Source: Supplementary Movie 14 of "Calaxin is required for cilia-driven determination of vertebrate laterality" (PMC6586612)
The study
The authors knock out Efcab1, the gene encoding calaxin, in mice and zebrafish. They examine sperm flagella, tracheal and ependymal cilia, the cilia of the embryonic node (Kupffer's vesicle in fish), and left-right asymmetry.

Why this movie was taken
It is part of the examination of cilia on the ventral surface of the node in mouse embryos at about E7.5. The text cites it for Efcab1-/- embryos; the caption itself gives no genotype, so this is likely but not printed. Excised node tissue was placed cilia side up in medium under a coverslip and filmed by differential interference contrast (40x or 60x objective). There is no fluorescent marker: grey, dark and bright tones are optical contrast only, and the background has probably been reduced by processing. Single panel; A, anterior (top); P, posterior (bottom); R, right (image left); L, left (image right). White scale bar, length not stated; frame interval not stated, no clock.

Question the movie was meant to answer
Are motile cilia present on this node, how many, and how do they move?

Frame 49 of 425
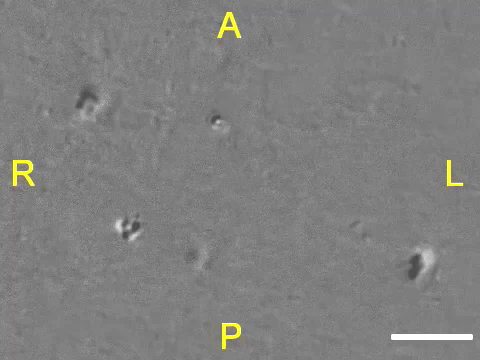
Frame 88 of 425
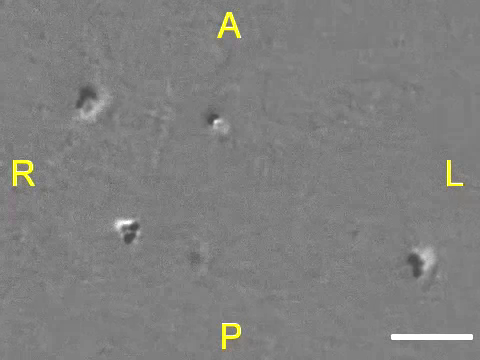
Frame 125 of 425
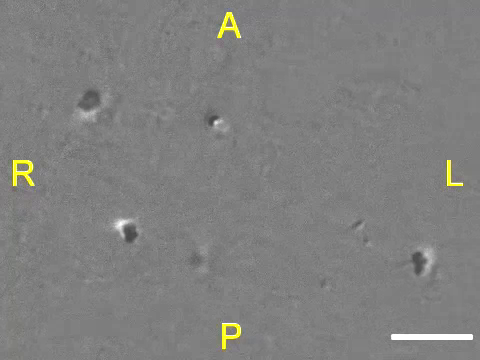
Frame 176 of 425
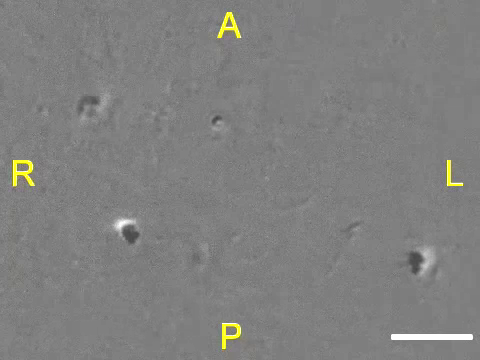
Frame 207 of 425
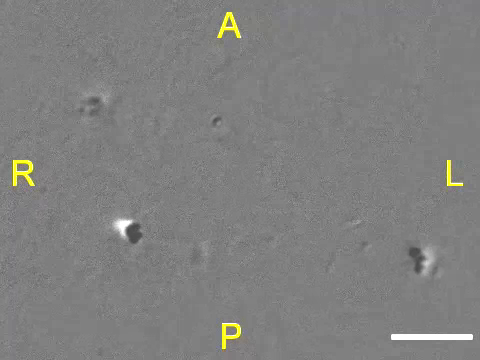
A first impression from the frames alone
Clockwise turns appear quicker than counterclockwise turns in the same cilium. Seen and timed in the notes: the farther-posterior cilium takes about 20-25 frames per counterclockwise turn (frames 49-88) and about 18-20 per clockwise turn later. The lateral cilium takes about 27 frames for a counterclockwise turn (frames 312-339) and about 19 for a clockwise one (361-379). The background does not predict a rate that depends on sense. Inference: a chiral axoneme could have a preferred, faster sense (clockwise, as in the wild type) and a slower reverse mode exposed when doublet sliding loses its order. Only a few turns support this, and other changes over time could be confounded with sense.

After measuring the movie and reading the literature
Mutant cilia may turn slightly faster clockwise
In one mouse node thought to lack calaxin, three of three tracked cilia keep reversing their direction of rotation and average about 10-20% shorter turns clockwise (the normal direction), but no cilium shows this convincingly on its own.

Wild-type nodal cilia rotate one way, and that handedness drives leftward flow. The claim was that in this node, probably Efcab1-/- (no genotype in the caption), cilia turning both ways are quicker clockwise. The decisive test, many reversals in several genotyped nodes, cannot be run here: there is one film, three trackable cilia and no frame rate.

The switching is seen in three of three cilia. Every-frame montages and tip tracks show the lateral cilium reversing about nine times. In wild-type Movie 13, eight of twelve sites turn clockwise in every frame without reversing; the other four gave mixed sense, possibly through crowding.

The rate claim is weaker. The quoted turns check out: about 24 then 19 frames in the posterior cilium, about 28 and 19 in the lateral one. Those were striking examples. Over whole tracks the means are 23.2 against 19.3, 23.9 against 20.9, and 18.8 against 16.1 in a third cilium not used to form the claim. Spectral centroids agree in sign at every tracker setting. With each run as one observation, the difference averages 2.1 frames, p=0.053, and none of three cilia is significant alone.

Several measurements disagree. Frames per turn from the angle about the centre favour neither sense consistently, heading gives equal times in the lateral cilium, spectral peaks coincide in the posterior cilium at two settings, and median tip speeds nearly match. Simulated cilia of equal speed scatter by ±2.4 frames, and the spectral measure leans slightly towards the claim.

Elapsed time is not the whole answer: clockwise is faster in 15 of 17 neighbouring run pairs, though these overlap. A nearly planar beat whose axis drifts clockwise could shorten clockwise cycles without any faster mode; that drift appears in two cilia and not in the third.

The paper reports irregular, often planar motion and plots tangled tip paths without time or sense (Fig. 4g). Neither reversal nor rate by sense was found in the passages read, the Fig. 4 image or the supplement text; Fig. 5 was read only by legend. The zebrafish follow-up reports slower or irregular rotation, not split by sense in the passages read. Searches covered openly licensed titles and abstracts only.

Verdict: bidirectional turning and the quoted turns are confirmed; a modest clockwise advantage is suggestive, about as likely chance as real. The chiral-axoneme cause is untested, and nothing here extends beyond three cilia in one node.

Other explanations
1. Chance from few runs with fluctuating speed, about 40%. For: p=0.053, overlapping run means, ±2.4 frames scatter in simulation, nulls by other estimators. Against: same sign in 3 of 3 cilia, 15 of 17 neighbouring pairs.
2. Slow CW precession of an elliptical or near-planar beat, about 15%: shortens CW and lengthens CCW cycles at one beat rate. For: CW precession in A (-0.0024 turns/frame) and C (-0.0059); 18-22% of frames near-planar. Against: zero in B; stronger during CW runs.
3. Tracking, focus or shading, about 5%. For: fading tips, C weak, spectral bias +0.8. Against: time-symmetric tracker (inference); no interval bias in simulation.
4. Elapsed time only, low: CCW in A at 235-258 and 331-354 is slower than the CW runs around it.

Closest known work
Nearest opened: PMC6586612 (source; passages, Fig. 4, supplement text): same mutant, irregular and often planar nodal cilia. Left as new: explicit CW/CCW switching within one cilium, and a possible rate difference by sense.
PMC10139691 (passages opened): calaxin-/- zebrafish Kupffer's vesicle cilia rotate more slowly or irregularly; partial loss of outer arm dynein; no rate by sense in passages read.
PMC12633728, PMC5300185 (passages opened): other node-motility mutants; nothing on rate by sense in passages returned.
Not opened, search openings only: PMC12053360 (Chlamydomonas uni1 live cells mostly CCW, demembranated models slower and more CW; whole cells), PMC7834020 (bacterial motor speed differs by sense; unrelated machine), PMC7817014 (Cfap53 node cilia immotile).

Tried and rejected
Net angle about a fixed centre: fails when the loop moves off centre (B, 213-266). Cumulative heading: inflated by small loops in A and C. Both are still reported as evidence against. Tip speed: nearly equal. Fourth site at (238,238): too intermittent. Elapsed time as sole cause: rejected by neighbouring runs.

